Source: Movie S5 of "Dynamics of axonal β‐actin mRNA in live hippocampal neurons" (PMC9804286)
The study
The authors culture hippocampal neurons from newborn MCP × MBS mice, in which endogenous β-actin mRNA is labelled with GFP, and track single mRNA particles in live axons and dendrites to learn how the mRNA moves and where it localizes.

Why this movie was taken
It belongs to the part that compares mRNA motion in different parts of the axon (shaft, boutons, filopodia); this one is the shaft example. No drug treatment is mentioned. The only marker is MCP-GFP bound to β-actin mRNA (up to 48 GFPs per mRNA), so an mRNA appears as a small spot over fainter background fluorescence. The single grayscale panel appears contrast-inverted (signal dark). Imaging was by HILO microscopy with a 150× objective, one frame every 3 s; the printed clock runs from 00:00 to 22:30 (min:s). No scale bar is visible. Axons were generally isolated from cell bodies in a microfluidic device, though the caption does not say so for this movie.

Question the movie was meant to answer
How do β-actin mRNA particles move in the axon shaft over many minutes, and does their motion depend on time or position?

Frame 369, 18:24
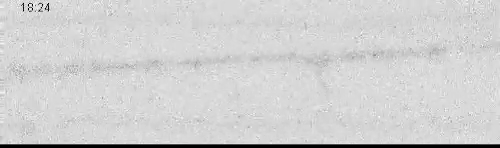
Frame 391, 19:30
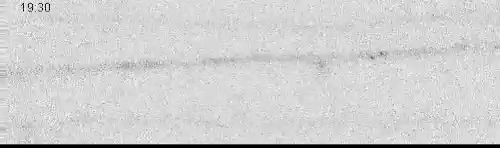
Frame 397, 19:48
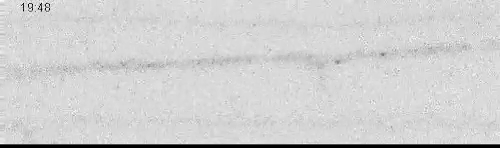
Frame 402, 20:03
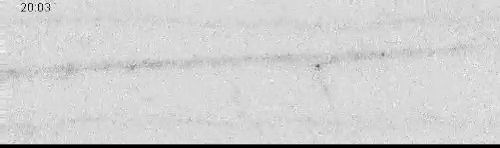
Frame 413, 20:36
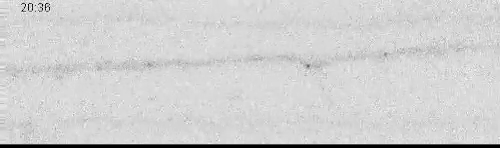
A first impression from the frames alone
The encounter may be an exchange (newcomer captured, held mRNA released) instead of one mRNA passing another. Seen: two spots are separate at 19:15, merge into one broad spot from 19:18 to 19:27, and are two again at 19:30. The spot that stays behind sits a few tenths of a µm farther toward the far end than the held particle did before the meeting (compare 16:18-18:00 with 19:48-20:03). If the order along the shaft is kept, the newcomer stops and the old resident leaves, and the total distance moved is shorter than if they crossed. My notes called the crossing high confidence, but identity is unresolved during the overlap. The edge-of-shaft position before and after favours crossing, though the offset is only a few tenths of a µm. Inference: an exchange would mean an arriving particle takes over a limited anchor, or shares a motor with and frees the resident. That is a different biology from independent lanes.

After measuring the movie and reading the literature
Moving mRNA probably slipped past a held one
Two β-actin mRNA spots met once in an axon and parted again, and because each spot appears to keep its own side of the axon, the moving one probably slipped past the held one, as the authors' plotted tracks already show, though an exchange of places cannot be ruled out.

Not testable here: nobody marked either mRNA, so which one left is inferred from one 3 s step in a compressed movie. Brightness, the obvious second test, did not decide it.

What is seen: an mRNA held in the shaft is met at 19:15 by another coming from the far end. They overlap for four frames and are apart at 19:30; one stays, one goes to the swelling. That much of the first reader's report is right. The staying spot does shift 4-6 px outward, but it makes such moves at other times.

The pair is better resolved than the reader thought. In two-spot fits one spot stays near or above the axon axis and the other 2-5 px below it throughout 386-390, and the spot that leaves is on the lower side. In 388-390 the lower spot sits alongside the upper one, 1.5-3 px beyond it, for 6-9 s; one frame later it is 9 px on the other side. Frame 388 is the weakest fit.

If the newcomer passed, each spot kept its side. If they exchanged, both had to change sides within seconds. The resident's own sideways motion favours passing by 11.5 log units in a Gaussian model, but by only 3.8-6.1 with a heavy-tailed one. Axial steps give 1.6 back to exchange, and the resident was on the lower side in 2 of 130 frames. The net support is moderate, about 2-4 log units, and I put crossing at 88%, exchange at 10%.

Of three other movies opened, one has a comparable meeting. In S7, #3 runs past a spot at x=179; before and after, the held spot is at 178-180 through frame 180 while the mover advances 16-27 px per frame. It is simplest as a pass, 1 of 1, with the same limit on identity. S6 and S8 show no such meeting that I could find.

The authors' Fig. 2A plots this movie with one track for the whole film and a second starting beyond the resident and ending at the swelling, so they assigned a crossing, without comment. Fig. S2's image could not be opened. The nearest other papers opened describe docking and run-rest motion, not replacement; the search was limited.

So the exchange reading is not supported but not excluded. Lanes, anchors and the cause of the pause are untested. Imaging at 10-20 Hz or photoconverting one particle would settle it.

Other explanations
Exchange (newcomer captured, resident released): about 10%, not excluded. For: shorter axial steps, outward shift of the staying spot, 6-9 s side by side, uninformative brightness. Against: both spots must swap shaft sides within a few seconds; the outward shift is within ordinary wander.
Merge and re-split with mixed contents: about 1%. GFP flux cannot exclude it; nothing measured requires it.
Artefact: about 1%. No near-duplicate frames; background noise SD 5.7-6.8 in 380-395 except 8.3 in 391, the first separated frame, but the separation persists and grows in 392-400.

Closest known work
PMC9804286 (source, opened): nearest. Its Fig. 2A tracks are the crossing, and it calls S7 #3 transport without docking. Left as new: only the lateral-position check of identity.
PMC5563073 (opened, passages): RNA granules dock and sometimes leave at branch sites in Xenopus retinal axons; no replacement of one by another in the passages read.
PMC5783941 (opened, word search): neuronal mRNP runs and rests; no hit on mRNPs merging or exchanging.
PMC10946522 (opened, word search): dendritic β-actin and Arc mRNP statistics; no hit on mRNPs merging or passing each other.

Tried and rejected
Outward shift as a sign of exchange: rejected. Brightness as a test: inconclusive; my first draft's 'departing spot about twice the flux' holds for 393-394 only, not 391-392. Gaussian lateral likelihood: too strong, replaced by the heavy-tailed one. Synthetic control as an identity test: it only tests order. S7 as independent proof: 5 s frames with steps of 16-27 px, and the mover was not detected separately in frame 177, so a pass is inferred there too.

